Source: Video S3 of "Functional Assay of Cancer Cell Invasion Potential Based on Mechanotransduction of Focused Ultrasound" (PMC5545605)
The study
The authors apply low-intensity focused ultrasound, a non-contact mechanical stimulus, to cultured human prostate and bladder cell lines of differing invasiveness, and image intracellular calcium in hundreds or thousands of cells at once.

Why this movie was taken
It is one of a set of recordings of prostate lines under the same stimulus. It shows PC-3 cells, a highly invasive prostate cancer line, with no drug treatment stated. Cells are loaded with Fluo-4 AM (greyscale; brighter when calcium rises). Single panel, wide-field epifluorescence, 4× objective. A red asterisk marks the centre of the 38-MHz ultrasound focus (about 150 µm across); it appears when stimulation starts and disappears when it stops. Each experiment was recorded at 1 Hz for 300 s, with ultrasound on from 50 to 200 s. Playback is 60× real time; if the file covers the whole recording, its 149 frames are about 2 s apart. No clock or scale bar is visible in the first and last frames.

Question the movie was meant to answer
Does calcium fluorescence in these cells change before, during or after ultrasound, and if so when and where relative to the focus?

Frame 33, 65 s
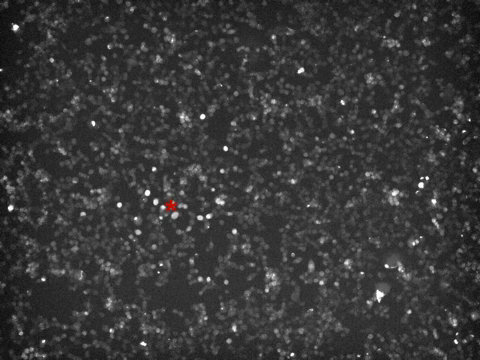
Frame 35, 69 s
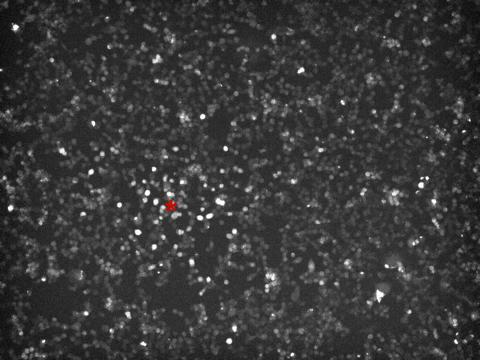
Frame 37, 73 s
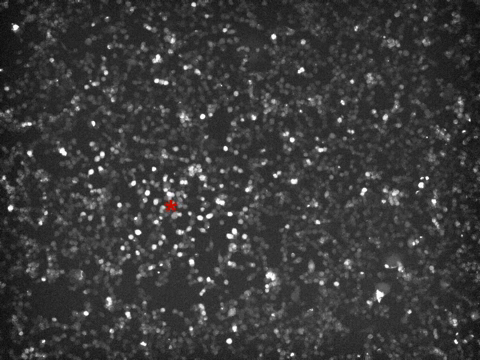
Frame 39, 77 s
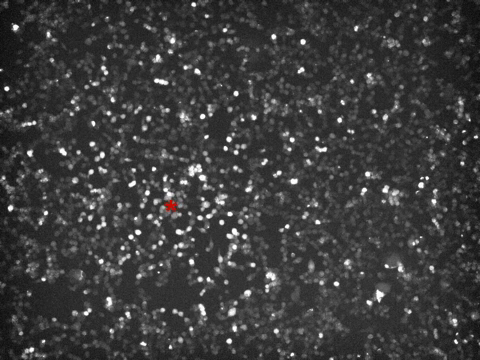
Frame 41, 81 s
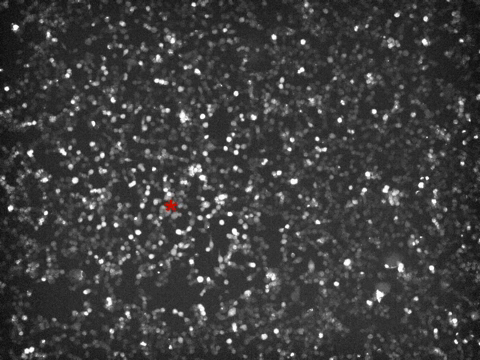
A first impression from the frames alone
The calcium response spreads outward without slowing, unlike simple diffusion from a point. Measured in the notes: a quarter of cells have responded by 67 s within 7 cell diameters, by 75 s at 13-20 and by 87 s at 40-60. The second interval covers much more distance per second than the first. Established: diffusion from one source slows with distance, because arrival time grows roughly with distance squared. Inference: lone diffusion from the focus is a poor fit. Regeneration by responding cells, transport by streaming, or a weak stimulus acting everywhere with an intensity-dependent latency would fit better. The last would also explain the lack of a sharp front.

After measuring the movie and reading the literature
Calcium spread does not slow in one PC-3 movie
In one recording of PC-3 prostate cancer cells, the calcium response to focused ultrasound spreads about 1 mm in roughly 15-20 s without slowing, too fast for a messenger diffusing from the focus alone, but recordings of two other responding cell lines do not show this pattern and the cause was not tested.

What is missing comes first. The cause was not tested: no mechanism model was fitted, the movie has no blocker, and the local relay test was negative. The result concerns one PC-3 movie.

In it, focused ultrasound starts calcium rises near the focus about 12 s after the marker appears, and within roughly 15-20 s responses reach about 1 mm. Of 1,049 usable cells, 881 responded. Ten percent had responded at 58.7 s around 75 µm, 68.6 s around 441 µm and 75.4 s around 976 µm. Arrival time grew with distance to a best-fit power of 0.4-0.75 in 9 of 9 settings. In 120 of 120 resamples at threshold 12 the power was 1.25 or less, whereas simulated diffusion-like data gave 1.75 or more in 24 of 24 fits. One looser setting, median cells at threshold 25, had a bootstrap tail to about 1.45, and losses differ little between models. A small image expansion at ultrasound onset created false early responses, so the baseline was taken after it.

"Without slowing" therefore holds here. "Speeding up" does not: at 25% the speeds are 42 then 45 µm/s and the ratio interval includes 1. Coverage beyond 900 µm is only to the right of the focus, 170 cells.

Passive diffusion from the focus alone is very unlikely: about 8,200 µm²/s would be needed, over 20 times ATP (hand calculation). ATP re-emitted by recruited cells is my leading but inferred explanation, at about 45%. The paper shows spread across a scrape and without gap junctions; a 2020 paper from the group abolished PC-3 responses with apyrase and P2 blockers; relay theory gives constant speed. Against it, PC-3 neighbours share no timing at 4 of 4 ranges, while DU-145 neighbours do, and apyrase removed all responses, not just distant ones. Streaming (one debris object leaves at onset) and wider mechanical triggering remain open.

The pattern repeats in 0 of 2 other responding movies: T24/83 slows and DU-145 has no distance trend. Three of three weakly invasive movies show no wave.

The source paper already plots this recording with a line at 77 µm/s; my 10% front gives 74. It does not compare that line with a diffusion law. What remains new is that comparison and the different front shapes in three single movies: a sound check on a plotted result, a new case of a known kind.

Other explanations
1. Flow-assisted messenger (acoustic streaming), alone or with relay, about 25%. FOR: one bright debris object beside the focus vanishes within 1-2 frames of onset. AGAINST: radial flow should itself slow with distance (inference). Flow at 300-1,000 µm was not measured; equal sectors do not exclude symmetric flow.

2. Weak or distributed stimulus with graded latency, including mechanical ATP release over a wide area, about 20%. FOR: no sharp front and no neighbour correlation in PC-3; DU-145 starts at scattered sites; some PC-3 cells step up at onset across the field, though this may be optical. AGAINST: focus about 150 µm, Mylar test against surface waves, T24/83 at 4 and 8 V responds mainly near the focus.

3. Passive diffusion from the focus alone, under 3% for this PC-3 movie (shape in a check, magnitude by hand). T24/83 has the diffusion-like shape, but its implied coefficient (about 4,500 µm²/s) is still over 10 times too high.

4. Measurement artefact, about 5%. The onset image shift is real but would not create a graded 58-75 s front; threshold and the near-focus zone were varied.

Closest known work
NEAREST: PMC5545605 (source, opened): same recording, plot and constant-speed line. What is left as new is small: a per-cell test of that line against distance-squared, and the finding that front shape differs among the three responding movies.

PMC7325310 (opened): same group, PC-3, 46 MHz; apyrase, suramin and PPADS abolish responses, PANX1 supports ATP release. The reader's blocker test already exists; no front-shape analysis in the passages read.

PMC7781602 (opened in passages): theory of diffusive relays, constant speed versus simple diffusion, compared with neutrophil swarming; not calcium or ultrasound.

PMC2857883 (opened in passages): mechanically started, ATP-dependent calcium wave in A549 and PC-3, with ATP release from bystander cells; no front-shape test in the passages read.

PMC5640625 (opened in passages): astrocyte wave at 9-23 µm/s, slower distally, attributed to passive ATP diffusion; the contrasting case.

PMC7804118 (opened in passages): 33-MHz streaming shear and Piezo1 calcium in single cells; bears on the streaming rival.

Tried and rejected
Pre-stimulus baseline: rejected; it gave false 48-54 s onsets.

Early-stepping cells as a real calcium population: unresolved. 64 up against 42 down in PC-3, 11 up and 18 down in BPH-1; 48% of the PC-3 ones fell below half their step during ultrasound. Excluded from fits.

Acceleration: not established.

Directional streaming: no PC-3 asymmetry at 300-600 µm; untestable beyond 900 µm.

Local relay signature: absent in PC-3, present in DU-145.

Generality: rejected, 0 of 2.

Not run, no calls left: explicit relay, advection and graded-latency fits; debris-flow tracking. Not possible here: blockers, perfusion, power series on this dish.

